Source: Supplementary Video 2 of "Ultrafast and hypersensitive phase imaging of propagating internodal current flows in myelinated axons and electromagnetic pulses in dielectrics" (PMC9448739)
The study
The authors build a label-free, ultrafast phase-imaging system (Diff-CUP: an interferometer plus a streak camera) and use it on myelinated axons teased from Xenopus laevis sciatic nerve and kept in Ringer's solution. Electrical activity is expected to change the optical path length slightly.

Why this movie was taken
It repeats the single-axon experiment under the same conditions. Five panels, stacked and labelled Axon 1 to Axon 5, each show a still grey microscope image of an axon near electrodes giving 1-µs, 10-V field pulses. Imaging was centred on an internode (the myelinated stretch between nodes of Ranvier). The overlay is a reconstruction from many interferograms with and without stimulus, not a raw recording: time-shift information is merged into the still image. Colour bar: grey, axon; dark to bright red, current (normalised intensity, not absolute phase or voltage); yellow, centroid. Frame rate 20 MHz; the printed clock runs from 0 to 3076 ns in the frames supplied. Scale bar 20 µm. Electrode positions are not marked.

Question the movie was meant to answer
After stimulation, where and when does the current signal appear in each axon, how does it change over time, and how alike are the axons?

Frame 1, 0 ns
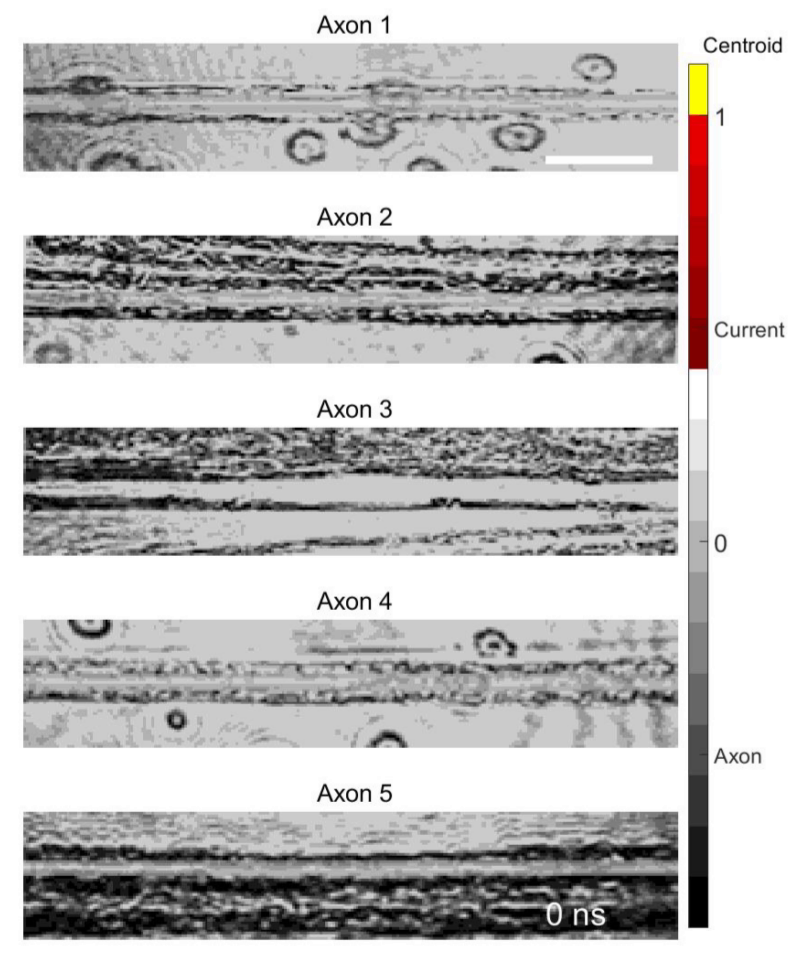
Each panel shows a frog sciatic nerve fibre at rest as far as this map reports: none of the five carries any current or centroid overlay at 0 ns. The printed clock does not itself establish when the pulse began.

Each fibre is an axon wrapped by Schwann cells, whose compact, lipid-rich myelin refracts strongly and probably accounts for the dark lines flanking the paler axon core. Axons 1 and 4 lie largely free, about 5–6 µm across, while 2, 3 and 5 run beside other fibres or nerve tissue. No fibre shows an obvious nodal gap along the roughly 120 µm in view, consistent with an internode.

In myelinated axons generally, sodium channels concentrated at the nodes regenerate the action potential. Between nodes, current flows along the axoplasm and charges the membrane, while myelin's high resistance and low capacitance limit the loss, so excitation reaches the next node quickly.

The experiment asks how field-driven current appears within a single internode. Nodal channels typically take tens to hundreds of microseconds to open and inactivate, so a 3-µs window probably captures fast, largely passive charge movement rather than a full action potential. Optical path length could change through charge-dependent refractive index or slight membrane movement; this map cannot separate them.

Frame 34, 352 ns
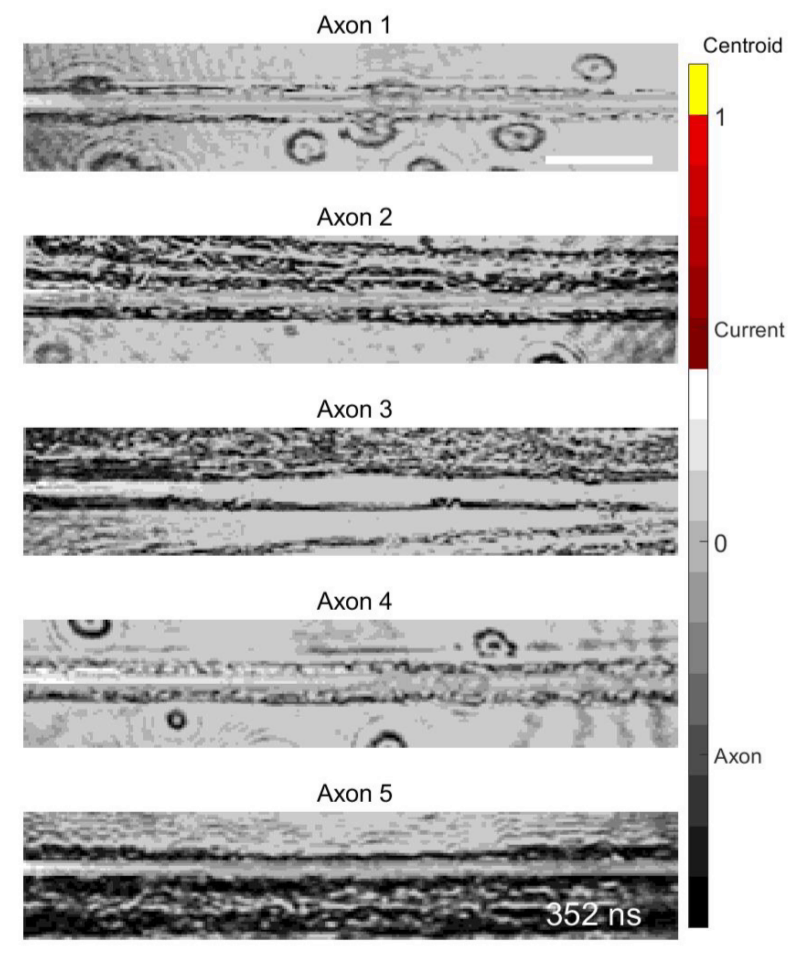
All five internodes are beginning to respond, each from the same end of the imaged stretch. The axon core there lightens above its resting level but has not yet reached the current band of the scale, so this is the weak leading edge of the signal and has no centroid yet. The lightening starts almost at once: a trace is present near the entry end of every axon by about 70–160 ns, and it grows smoothly to an obvious pale core by 352 ns.

The change fades along the fibre. That fits charge entering from beyond one end, flowing along the conductive axoplasm and starting to charge the axolemma and myelin. A gradual rise over some 0.3 µs is probably passive, since nodal channels would barely have begun to gate. In every panel it keeps to one straight strip about 3 µm wide, so its lateral limits probably reflect the zone chosen for analysis rather than the edges of the axolemma.

The lightening lies mainly in the first 20 µm of Axons 1, 2 and 5, reaches farther in 3, and extends faintly along most of Axon 4. Axon 4 may therefore conduct faster, though resting contrast also affects where a weak signal first shows.

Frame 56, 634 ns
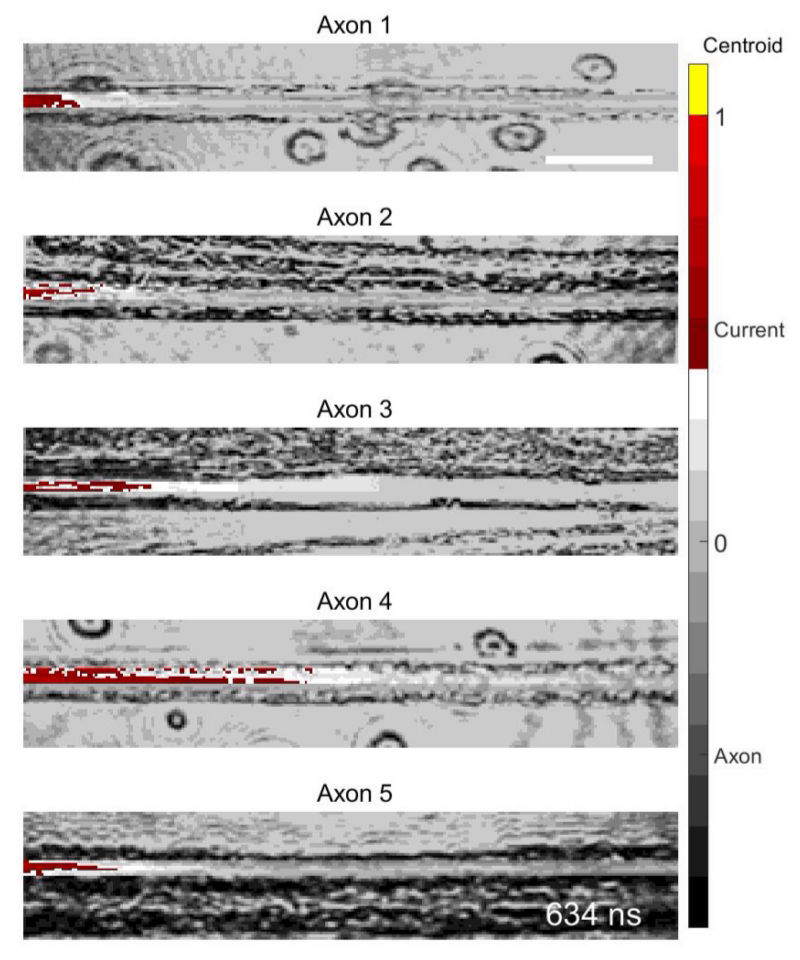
All five internodes now carry current, still entering from the same end and growing both stronger and longer. The first isolated points cross into the current band in Axons 2 and 4 by 399 ns, in 3 and 5 by 446 ns and in Axon 1 by 493 ns. By 634 ns current reaches about 10 µm in Axon 1, 15–25 µm in 2, 3 and 5, and over 50 µm in Axon 4, with a weaker lightened zone ahead.

The rising edge advances at an apparent 60–250 m/s, each fibre at its own fairly steady pace, mostly above the tens of metres per second known for frog myelinated fibres. It is therefore probably not a regenerating action potential. Two passive readings remain: a rising phase carried along the axoplasm, or a threshold contour sliding along a charge gradient that grows in place. Current is mostly in the lowest two bands, with no centroid, so the signal is still building. Neighbouring fibres show none, though the reconstruction may cover only the chosen axon.

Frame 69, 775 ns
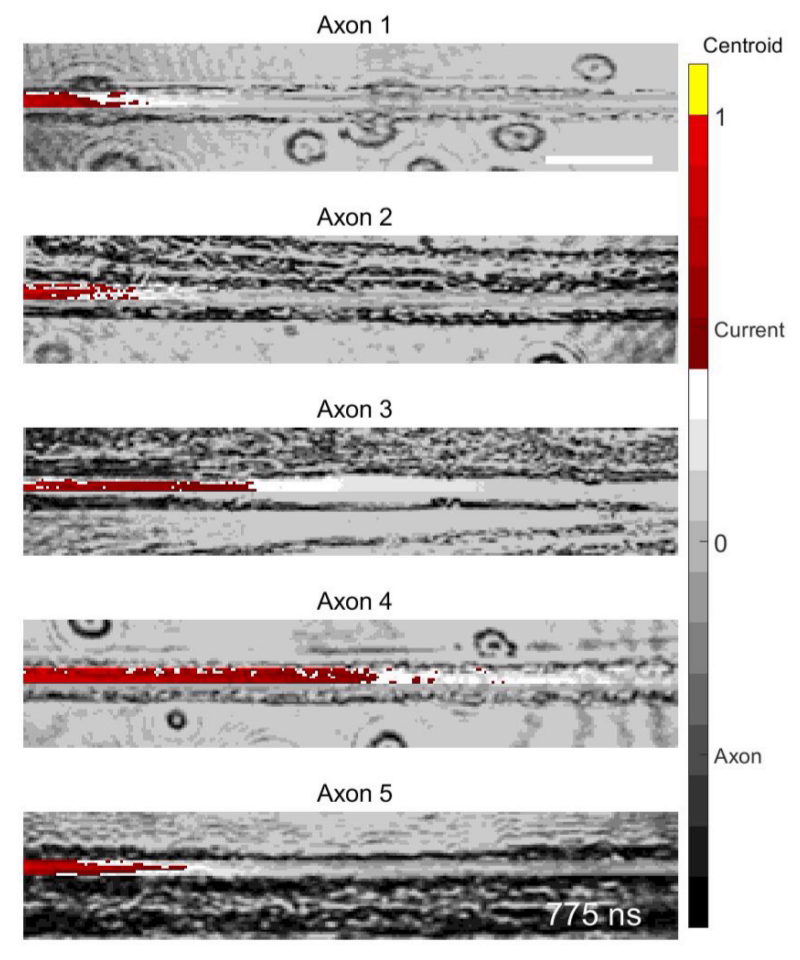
All five internodes are still on the rising phase: current strengthens near the end where it entered while reaching farther along the axon core. By 775 ns every axon has risen above the lowest current band near that end, most strongly in Axon 4, and the signal stays weaker farther along. Earlier gaps behind the edge fill in as each segment continues to charge its axolemma and myelin.

Continuous current now reaches about 15–20 µm in Axons 1 and 2, 30 µm in 5, 43 µm in 3 and 65 µm in 4, where isolated points appear out to about 90 µm.

Axon 3 has nearly doubled its reach yet lies mostly in the lowest two bands, so reach and strength are not the same. Faint and stronger levels advance together at much the same pace within most fibres, which fits a rising phase carried along the axoplasm at least as well as charging in place. No centroid has appeared, and there is no decline yet.

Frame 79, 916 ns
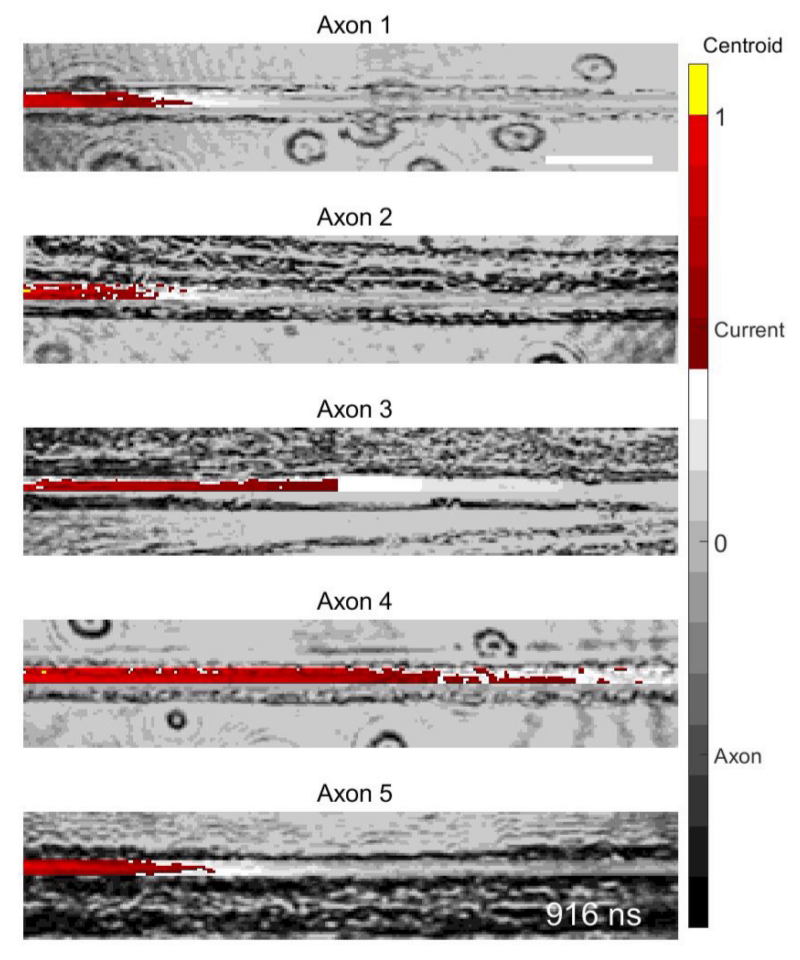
All five internodes are still charging. A few isolated points reach the top of the scale at the entry end of Axons 2 and 4, but they are scattered pixels rather than a compact marker, so they probably show saturation over locally bright tissue and not yet a true crest. Nothing behind them has declined.

Current reaches about 30 µm in Axons 1 and 2, 36 µm in 5, 59 µm in 3 and over 100 µm, patchily, in 4. The rising phase keeps its fibre-specific pace, roughly 60 m/s in Axons 1 and 2, 85–90 in 5, 130 or more in 3 and about 250 in 4. Axon 5's ragged outermost edge gains less than that, but scattered pixels are a poor guide to conduction. Such constancy favours a rising phase carried along the axoplasm, although a charge gradient growing in place could still mimic it.

In Axon 3, the faint zones ahead shift together with the edge by about 16 µm, almost keeping their widths, as expected if a fixed profile is moving along the fibre.

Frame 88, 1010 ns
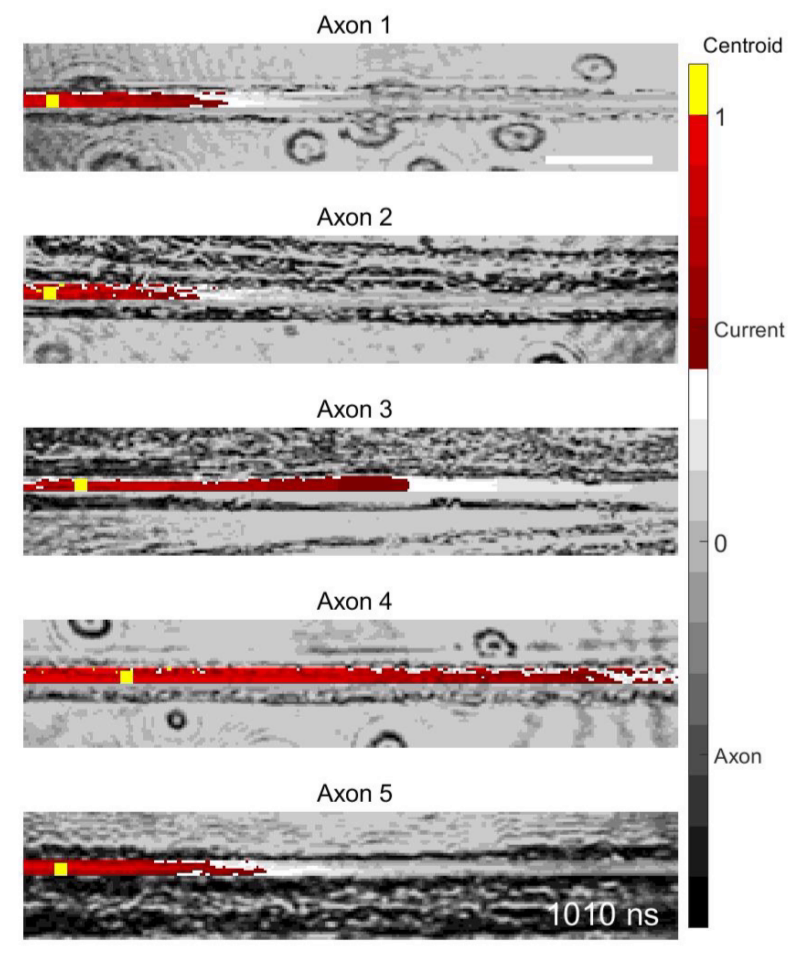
All five internodes now behave as if a crest of current has entered and is moving along the axon core. Around 916–963 ns, a compact centroid marker appears at the entry end of every fibre at nearly the same time. By 1010 ns it has travelled about 5 µm in Axons 1 and 2, 7 in 5, 11 in 3 and 19 in 4, roughly 60–240 m/s at steady rates.

The leading edge stays about 0.4–0.5 µs ahead of the crest in each axon. A similar time course carried at fibre-specific speeds would explain this, and why Axons 3 and 4 have the longest current zones. Differences in axoplasmic resistance or myelin may contribute to the speeds, though the reconstruction's time shifts may impose some regularity.

The crest moves at the pace already set by the rising phase, so each internode is passing on one profile rather than charging in place. The flow may still be passive between nodes; no clear decline follows the crest yet.

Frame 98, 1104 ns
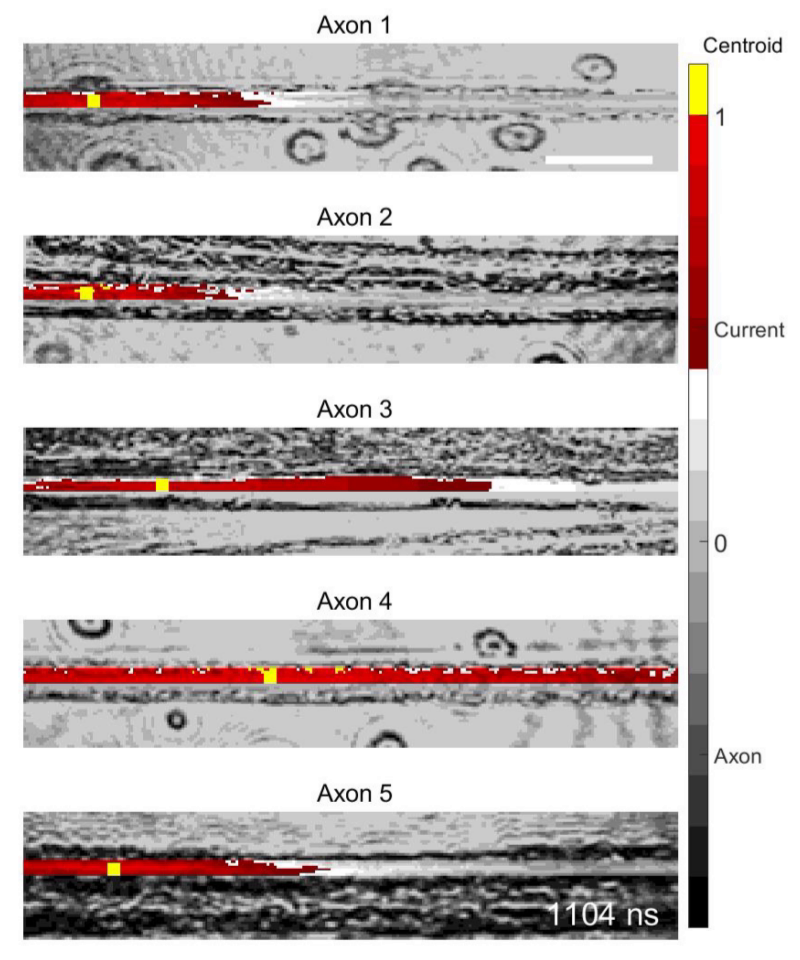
All five internodes carry the current crest onward as an almost unchanged profile. The centroid advances about 7–8 µm in Axons 1 and 2, 10 in 5, 15 in 3 and 27 in 4. In Axons 1, 2, 3 and 5 the leading edge moves at least as far, while Axon 4 now carries current across the whole view. Steady spacing favours travel along the axoplasm over charging in place, although the time-shift reconstruction could itself impose a fixed shape.

These shifts continue the earlier fibre-specific speeds, roughly 60–240 m/s. Such values need not conflict with slower overall frog conduction: in saltatory conduction, much of the delay arises at nodes, while internodal current spreads quickly.

Axons 1 and 4 look similarly wide, yet their crests differ more than threefold in speed. Visible calibre alone explains this poorly; myelin, axoplasmic resistance or electrode geometry may matter. No clear decline follows the crests, so their trailing phase is probably still beyond the entry end.

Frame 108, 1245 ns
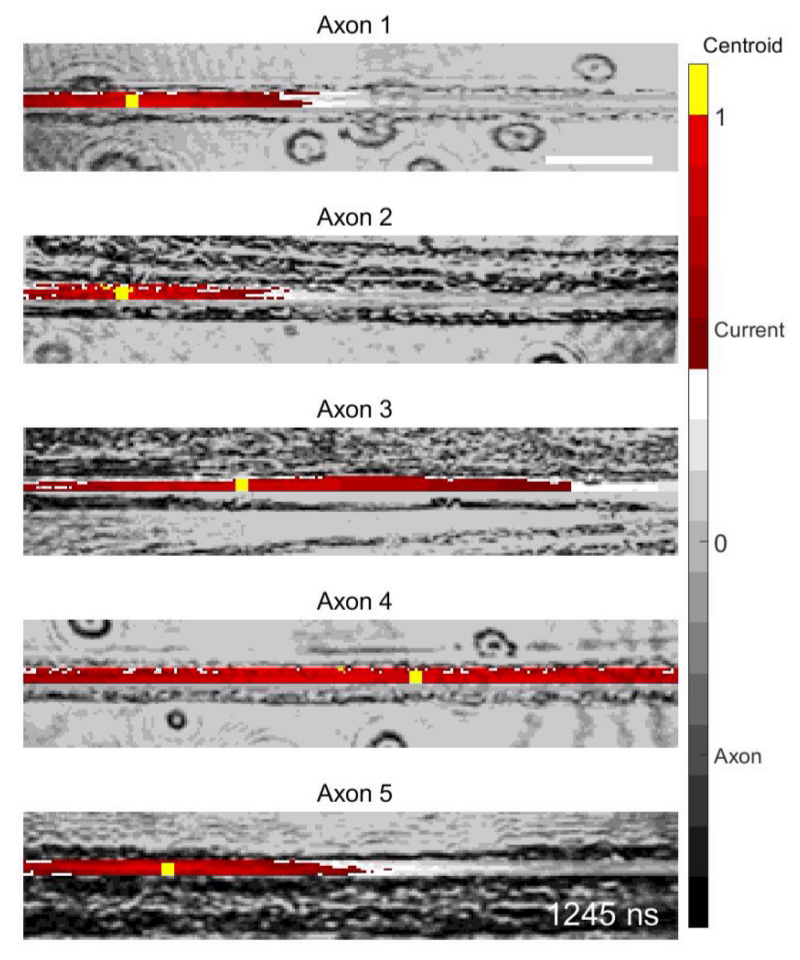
All five internodes keep passing the crest along the axoplasm, each at its own nearly constant speed. The centroid advances about 7 µm in Axons 1 and 2, 10 in 5, 15 in 3 and 27 in 4, almost the same distances as in the previous interval. The markers move smoothly while the clock jumps in 47-ns steps, so the apparent slowing is probably a timing artefact. Averaged since 1010 ns, the speeds remain about 60–230 m/s.

The leading current now reaches about 50–55 µm in Axons 1 and 2, 65 in 5 and 100 in 3, while Axon 4's far end strengthens as its crest approaches. No visible attenuation is evident, as expected if myelin limits loss, but normalisation could hide it.

Axon 3 shows new gaps near the entry end, behind its crest. They may be the first sign of falling charge there, although the current band has not cleared. The slower fibres show no clear trailing edge yet.

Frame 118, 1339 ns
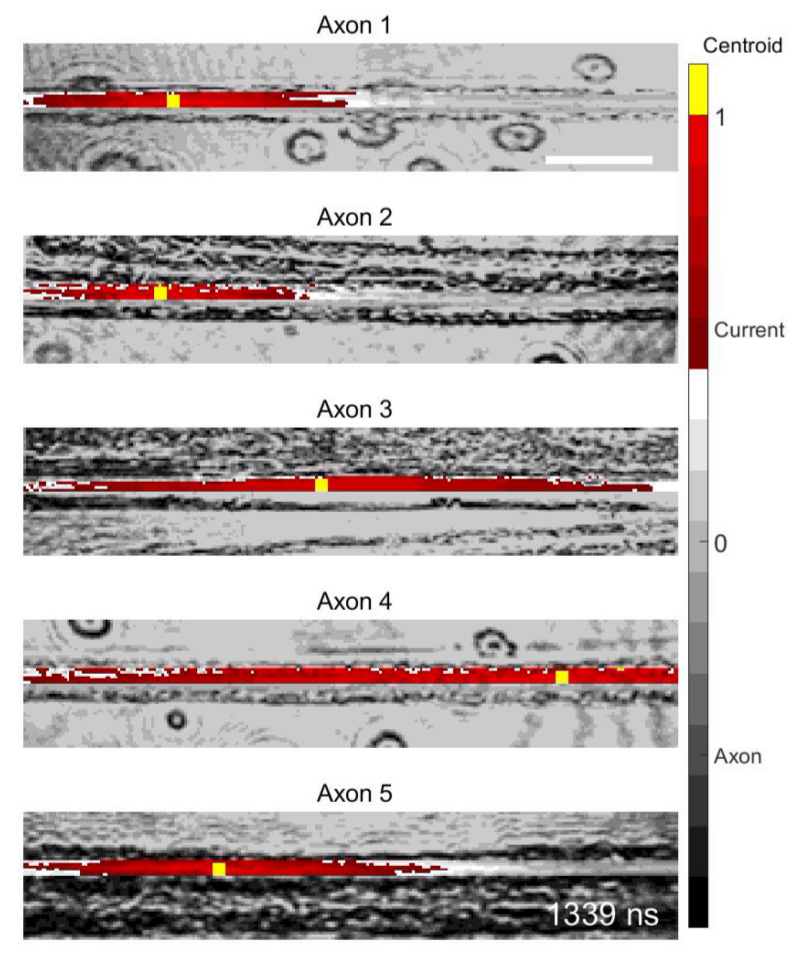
All five internodes have begun to lose current behind the crest, so the signal now behaves as a finite travelling pulse with a rise, a peak and a fall. Gaps near the entry end are now evident in every fibre, extending 2–3 µm in Axon 1, 10–15 µm in 2, 3 and 5, and about 30 µm in 4. This supports reading Axon 3's earlier gaps as falling charge.

The centroids advance about 7–8 µm in Axons 1 and 2, 10 in 5, 15 in 3 and 27 in 4, keeping their earlier pace. At the entry end, current took about 0.5 µs to peak and starts to drop out some 0.4 µs later. The time spent in the current band is therefore near 1 µs, similar to the stimulus, and the internode may be relaying the applied pulse passively. That width depends on where the band begins: counting the faint lightening, the rise alone took about 0.9 µs, so the match to the 1-µs pulse could be partly chance.

Axon 2's current edge gains only about 4–5 µm, whereas Axon 5's gains 15; uneven resting contrast probably distorts the edge, making the centroid the safer guide to travel.

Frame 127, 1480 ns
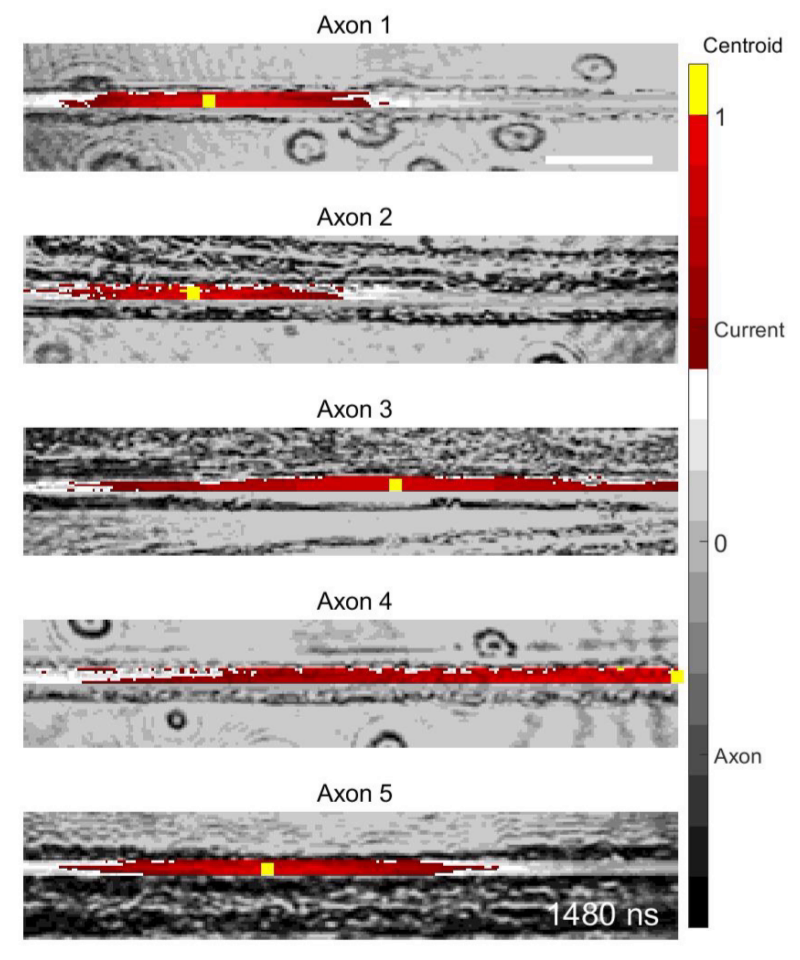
All five internodes are now emptying behind the crest, and Axons 1 and 5 hold the whole current pulse in view, with both a leading and a trailing edge. Current has fallen below its band over the first 7–10 µm in Axons 1, 3, 4 and 5; Axon 2 lags, with scattered current still at the entry end. The cleared core stays lighter than at rest, so the axolemma and myelin have probably not fully discharged.

The pulse spans about 62 µm in Axon 1 and 82 in Axon 5, in proportion to their speeds, so in both the current stays above its band for about 1 µs. Axon 4's crest has reached the far end, and Axon 3's leading edge also extends there.

A passive cable would normally broaden and weaken the pulse, yet it keeps a nearly symmetric shape and steady speed. Either myelin limits the distortion over this short stretch, or the time-shift reconstruction imposes the shape.

